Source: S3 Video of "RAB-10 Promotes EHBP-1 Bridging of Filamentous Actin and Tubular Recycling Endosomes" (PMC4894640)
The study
The authors work on the intestinal epithelium of living C. elegans and ask what the separate parts of the protein EHBP-1, a partner of the small GTPase RAB-10, do in endocytic recycling. EHBP-1 has an N-terminal C2-like domain (NT-C2), a central calponin homology (CH) domain and a C-terminal coiled-coil (CC) region that binds RAB-10.

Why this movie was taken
It is one of five matching movies comparing wild type, the ehbp-1(tm2523) deletion mutant, and the mutant expressing different two-domain fragments. This one is a young adult ehbp-1(tm2523) mutant expressing the C2-CH fragment, which lacks the CC region. Green is hTAC-GFP, the human IL-2 receptor alpha chain tagged with GFP, a model recycling cargo taken up without clathrin; it marks endosomes carrying it. Single panel, live spinning-disk confocal imaging (60x oil objective), worm mounted on agarose with levamisole. 1 frame per second for about 3 min (180 frames). No scale bar or clock is printed and the pixel size is not given.

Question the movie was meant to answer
What do the hTAC-GFP-labelled structures look like, and how, if at all, do they move or change over 3 min in this genotype?

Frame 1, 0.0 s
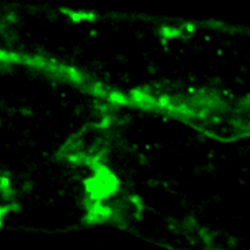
The intestinal epithelial cells of this worm take up hTAC-GFP from the basolateral membrane without clathrin, then normally return it to the surface. In worm intestine, RAB-10 supports the step from early endosomes to recycling endosomes, which often form a tubular network near the basolateral surface. EHBP-1 is thought to link these membranes to actin, with its C2-like domain contacting lipid and its CH domain contacting filaments. The C2-CH fragment lacks the RAB-10-binding coiled coil, so the movie asks whether membrane and actin contacts alone can sustain the tubules and their dynamics.

At the start, the cargo is spread very unevenly. Thin labelled lines along the tissue edges are probably basal membrane. The band through the middle probably follows apposed cell borders or the lumen-facing region, which hTAC-GFP alone cannot distinguish. The most intense signal is a large irregular mass near one basal edge, with slender extensions reaching toward the band. It could be clustered endosomes or folded membrane at a cell junction, and its saturated signal hides any internal structure. Elsewhere the cytoplasm holds scattered puncta, short elongated pieces and one ring-shaped compartment near the opposite edge, but no extensive tubular network in this plane. One frame cannot show whether the cargo is stalled or moving.

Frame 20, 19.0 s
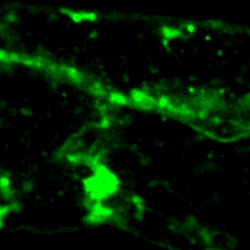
Most of the hTAC-GFP-bearing membrane holds its place and shape over these 19 s. The large mass, its slender extensions toward the central band and the clusters along the opposite basal edge remain in register, with no clear budding, merging or new tubule growth. This suggests that these compartments are anchored or exchange membrane slowly, though saturation could hide turnover inside the mass, and 19 s is too short to call the cargo stalled.

The small carriers are less uniform. One bright punctum in the cytoplasm between the mass and the band barely shifts for about 13 s. It then moves off, jumping by 15 s to the edge of a dim endosome beside it, and is gone at 16 s. The late run suggests release from a tether and then docking or fusion with that endosome, but the endosome does not visibly brighten, so departure from the thin optical section is at least as likely. Several other puncta, including those beside the ring-shaped compartment, stay nearly fixed, so whole-tissue drift is unlikely to explain the loss. Without the matching genotypes, this stability cannot be assigned to the missing RAB-10-binding region.

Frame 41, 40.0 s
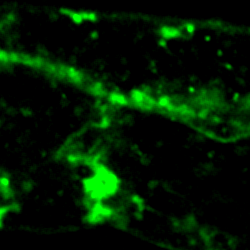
Directed transport of cargo is still possible in this genotype, even though the larger hTAC-GFP compartments stay anchored. Near the diffuse part of the central band, a carrier is in view by about 29 s and slides past, or through, a dim stationary endosome. From 33 s a thin extension reaches ahead of it toward the nearby basal membrane. The bright body then runs along that line, about three times faster at 38-41 s than at first, and is compact by 40 s. The dim endosome looks the same before and after, so this is better read as a carrier following a cytoskeletal track than as a bud cut from that endosome. In wild-type intestine, hTAC-GFP tubules extend, detach and join opposite endosomes (PMC7239482).

Close by, two puncta keep apart until about 37 s. One then moves up to the other, and at 39 s they form a single elongated body, brighter than either, as expected of docking or fusion. On the mass-facing margin of the band, a punctum that had been still slips a short way along the margin at 21-26 s and stops. The stalk beneath the basal cluster next to the ring rounds into a bead by 26 s but keeps its thin tail. The large mass is unchanged.

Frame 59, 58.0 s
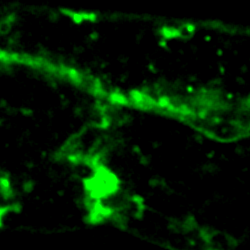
Small hTAC-GFP carriers go on moving and coalescing, while the large mass, its extensions and the basal clusters stay anchored. Two sites show a similar joining. Beside the mass, an endosome and a small body next to it become one rod by 45-46 s and a compact, brighter oval by 48 s. Between the ring-bearing cluster and the central band, two faint puncta keep their spacing until about 50 s, become one elongated body by 52-54 s, and condense into a brighter carrier with a short tail by 58 s, with about the signal the pair had together. Fusion fits both, but docking or the shortening of one dim tubule would look similar.

The body formed by the two puncta near the diffuse part of the band rounds up by 42 s. By 45 s its signal has fallen back to about that of one punctum, so either cargo left it or one partner slipped out of the section. It later creeps toward the diffuse part.

The carrier that ran along a track fades abruptly at 41-42 s where it meets a faint spot. A bright carrier emerges from the same place at 54-55 s and moves back toward the band by 58 s. It may be the same carrier returning to the section, or a new one budding there. On the band's mass-facing margin, the resting punctum hops again at about 55 s. The beaded stalk keeps its tail, without scission.

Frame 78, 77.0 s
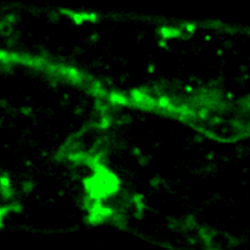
The cargo still redistributes locally, while the large compartments it sits in remain anchored. On the arm leaving the large mass, a bead of hTAC-GFP holds until about 60 s, begins to lengthen by 64-68 s and is a broad streak along the arm by 77 s. The cargo is probably spreading along continuous membrane, or a docked endosome is flattening into it. A slight focal shift could also blur the bead, but the neighbouring extensions keep their form.

The carrier that condensed by 58 s has become a compact oval by 77 s, still a single body. On the mass-facing margin of the central band, the hopping punctum slides toward the band's brighter stretch by 69-70 s, then returns by about 75 s, so it shuttles along the margin rather than travelling one way. The short carrier running toward the band fades at 60-61 s as it nears the diffuse part, with no visible fusion. Two other puncta arise beside dim endosomes: one, on the mass side of the band, lasts from about 60 to 76 s, and the other, beyond the diffuse part, appears at 72 s and persists. These could be buds or vesicles entering the section. The mass and the beaded stalk show no scission.

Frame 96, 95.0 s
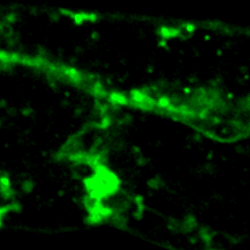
The large hTAC-GFP compartments remain anchored, while the smaller carriers move only in short, local steps. The oval carrier still holds its cargo signal at 80 s, then turns its long axis and dims sharply by 86 s, when it again looks two-lobed, and persists as a fainter spot in nearly the same place. Nearby puncta stay bright, so it probably tilted or partly left the optical section, although cargo loss is possible. The two-lobed look means that the pair may only have docked, so fusion is not established.

A bead on the mass-facing margin of the central band stays put until about 89 s, then creeps along the margin toward the brighter stretch of the band by 95 s. Near the diffuse part of the band, a punctum that had barely moved all interval takes a small step between 93 and 95 s. Neighbouring structures hold position, so whole-tissue drift does not explain these movements. Pausing then moving fits carriers tethered, perhaps to actin, and intermittently released. Two endosomes in the cytoplasm beside the mass keep their spacing, showing that proximity alone does not lead to fusion. The bead on the arm of the mass has flattened further, into an even streak.

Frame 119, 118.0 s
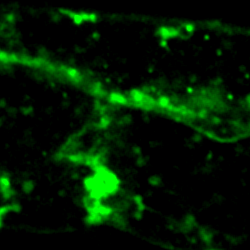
The large hTAC-GFP compartments stay anchored, and the small carriers mostly pause or retrace short steps. The bead on the mass-facing margin of the central band stops: after its move it stays within about a bead's width for the rest of the interval. The punctum near the diffuse part of the band wanders around its new position, then at 112-115 s steps back almost to where it began the movie. Nearby brighter endosomes barely shift, so these are the carriers' own movements, and the reversal fits confinement by a tether better than transport along a track.

On the arm of the mass, cargo that had been spread in an even streak gathers again into a bead by about 110-118 s, while the stretch between bead and mass dims. It thus returns to much the same pattern as at the start, so the cargo is probably shifting back and forth along continuous membrane, or the arm is tilting in and out of the section. There is no sign of a neck closing. The two close endosomes beside the mass still do not fuse. Nearly two minutes in, no tubular network has grown in this plane, so the compartments look stable, though cargo may still exchange within them.

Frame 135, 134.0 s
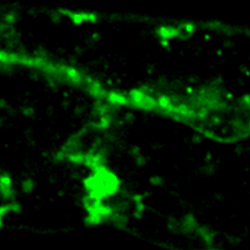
The thin hooked strand running from the mass side to the bead near the central band probably remains one continuous piece of membrane, so its cargo could still exchange along it. It shows no gap at any time in this interval. On the neighbouring arm of the mass, the re-formed bead keeps its cargo, and the stretch joining it to the mass fills in slightly by about 126 s, so no scission is seen there either.

Elsewhere the hTAC-GFP compartments stay anchored. The bead on the mass-facing margin and the punctum near the diffuse part of the band move only marginally, consistent with a pause in hindered transport. On the opposite margin of the band, a punctum comes into view abruptly at 119 s and then rests. Beyond the diffuse part, a bright punctum that had sat between two dim endosomes moves against one of them by about 127 s and stays there without spreading its signal, which looks like docking without fusion. The paired endosomes beside the mass remain separate, though their signals have become about equal. Long-lived thin strands therefore persist without the RAB-10-binding region, but this plane shows neither their outgrowth nor carriers leaving them, and persistence alone does not demonstrate normal recycling.

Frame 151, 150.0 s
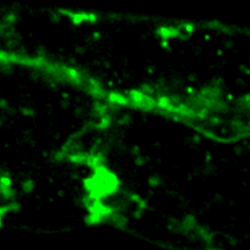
Small endosomes are still remodelling their membrane, while the large hTAC-GFP mass and the basal clusters stay anchored. The beaded, tubule-like endosome beside the mass loses a short side spur by about 139 s. Its upper bead then edges toward the mass while the middle swings slightly away, leaving the chain more oblique by 147-150 s, with a new short spur near the middle bead. The outer end of a faint strand that had run from that bead toward the next basal patch weakens at about 150 s. Its beads stay linked, so this looks like a flexible tubule bending, perhaps pulled at one end by actin, rather than scission. A very faint strand between it and the mass may be a connection, but it is too weak to establish cargo exchange.

On the band's margin facing away from the mass, a resting punctum makes a single short hop along the margin at about 147 s. The neighbouring elongated endosome becomes rounder, with no visible fusion or budding; relaxation of its membrane or tilting could explain this. The paired endosomes remain separate. The hooked strand to the bead near the band persists, further supporting continuous membrane. Reshaping therefore continues without the coiled coil, but no net cargo export or network growth is visible here.

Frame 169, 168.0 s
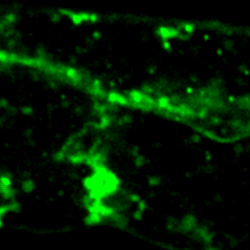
Small hTAC-GFP endosomes keep shuffling locally around a framework of larger compartments that has now held for nearly three minutes. On the central band's margin facing away from the large mass, the punctum that had hopped along the margin rests until about 161 s, then hops again, brightens at 162 s and stays there to 168 s. Its new place overlaps cargo already on the margin, so it has probably docked there, though rising further into the optical section would also brighten it. Rest, hop and rest again are what a carrier intermittently released from a tether would do.

Of the paired endosomes beside the mass, the one nearer the band loses signal while its partner holds its own. The two are still distinct. Cargo passing between them, or the pair tilting, could explain this. The beads of the tubule-like endosome beside the mass look more separate by 168 s, as if the necks have thinned, but they keep their arrangement and do not disperse, so scission is unproven.

The punctum near the diffuse part of the band only wavers around its position. The hooked strand still joins its bead. A dim spot inside the mass enlarges slightly, but in so saturated a region it cannot be read as a lumen.

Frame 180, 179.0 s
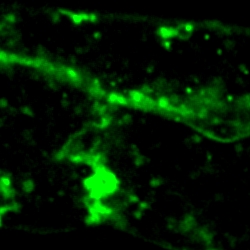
Even in the last seconds, the larger hTAC-GFP compartments stay anchored while small endosomes bend and make short moves. In the tubule-like endosome beside the mass, the middle bead swings further from the mass and turns crosswise to the chain, widening the gap to its upper neighbour. The beads still do not disperse, so a flexible tubule with thin or out-of-plane necks remains as likely as separate, co-tethered vesicles. The stalk under the basal cluster next to the ring also changes: its bead lengthens and then thickens as the thin tail is drawn in by about 171-174 s, without detaching. Beside the band, on the side away from the mass, a small punctum shifts toward a neighbour at about 168-172 s and stops. The punctum near the diffuse part of the band shifts only slightly. The hooked strand still reaches its bead, and the dim spot in the mass shrinks again, so its earlier enlargement was probably fluctuation rather than a growing lumen.

Over three minutes, membrane in this genotype still reshapes and small carriers hop, with one faster run, but no extensive tubular network or clear scission appears in this plane. That would fit weakened RAB-10-linked remodelling, but only matched imaging of the other genotypes, and measurements of cargo return, can show whether the missing coiled coil is responsible.

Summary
Intestinal cells take up hTAC-GFP at the basolateral membrane and normally recycle it through RAB-10-dependent endosomes. EHBP-1 is thought to couple these to actin. Here the cells have only the C2-CH fragment, without the RAB-10-binding coiled coil.

From 0 to 179 s, most labelled membrane stayed anchored: the large saturated mass, its strands, the basal clusters and the ring-shaped compartment. On one arm of the mass a bead of cargo spread into a streak at 64-95 s and gathered again by 118 s, so cargo probably shifts along continuous membrane there.

Small carriers changed more. One carrier ran past a dim endosome toward the basal membrane at 29-41 s, speeding up about threefold, and faded; another left the same place at 54-60 s. Two puncta joined at 39 s, and two more pairs condensed by 48 and 58 s. Puncta on both margins of the band sat still and then hopped, sometimes backward. The tubule-like endosome beside the mass bent by 150 s and looked like separate beads by 179 s. No network grew, and no clear scission or cargo delivery was visible.

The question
Partly answered. In this genotype hTAC-GFP marks a large irregular mass, basal clusters, thin strands, a ring-shaped compartment, short beaded tubule-like endosomes and scattered puncta, without an extensive network in this plane. Large structures barely move. Small ones rest, hop, bend, disappear or possibly fuse, and directed runs are rare but present (29-41, 54-60 s). Movement and remodelling therefore continue without the coiled coil. The companion movies show a dense labelled network in wild type and mainly separate puncta in the mutant, but in different planes, so they do not settle whether C2-CH restores anything. In human EHBP1 the C-terminal Rab-binding domain also restrains the actin-binding CH domain (PMC7442826), so the fragment may have lost both RAB-10 control and a brake; this is not tested here. Saturation, one thin section and the missing scale prevent absolute speeds or network extent from being judged, and cargo return is not reported.

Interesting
1. The beaded endosome goes from a nearly continuous curve (0, 58 s) to a bent chain of three beads (150-179 s). This could be tubule necking with failed or late scission, or tilting. Confidence is moderate for the reshaping, low for scission. Fast z-stacks and photobleaching one bead would test whether the beads stay connected.

2. Puncta alternate rest and hops. The one near the diffuse part of the band steps away by 95 s and is almost back by 115 s. One on the mass-facing margin shuttles back and forth at 55-95 s, then rests. That suggests confinement by a tether rather than steady transport, in contrast to the fast carrier. Confidence is high for the reversals, low for the tether. Track them in 3D, with an actin marker and after actin disruption.

3. The carrier at 29-41 s sends a thin extension ahead, loses most of its signal within 2 s beside a faint spot, and a bright carrier leaves that spot 12 s later. Leaving and re-entering the section, or delivery followed by budding, could explain this. Confidence is high for the run, low for delivery. Fast z-stacks with RAB-10 and DYN-1 markers would distinguish these.

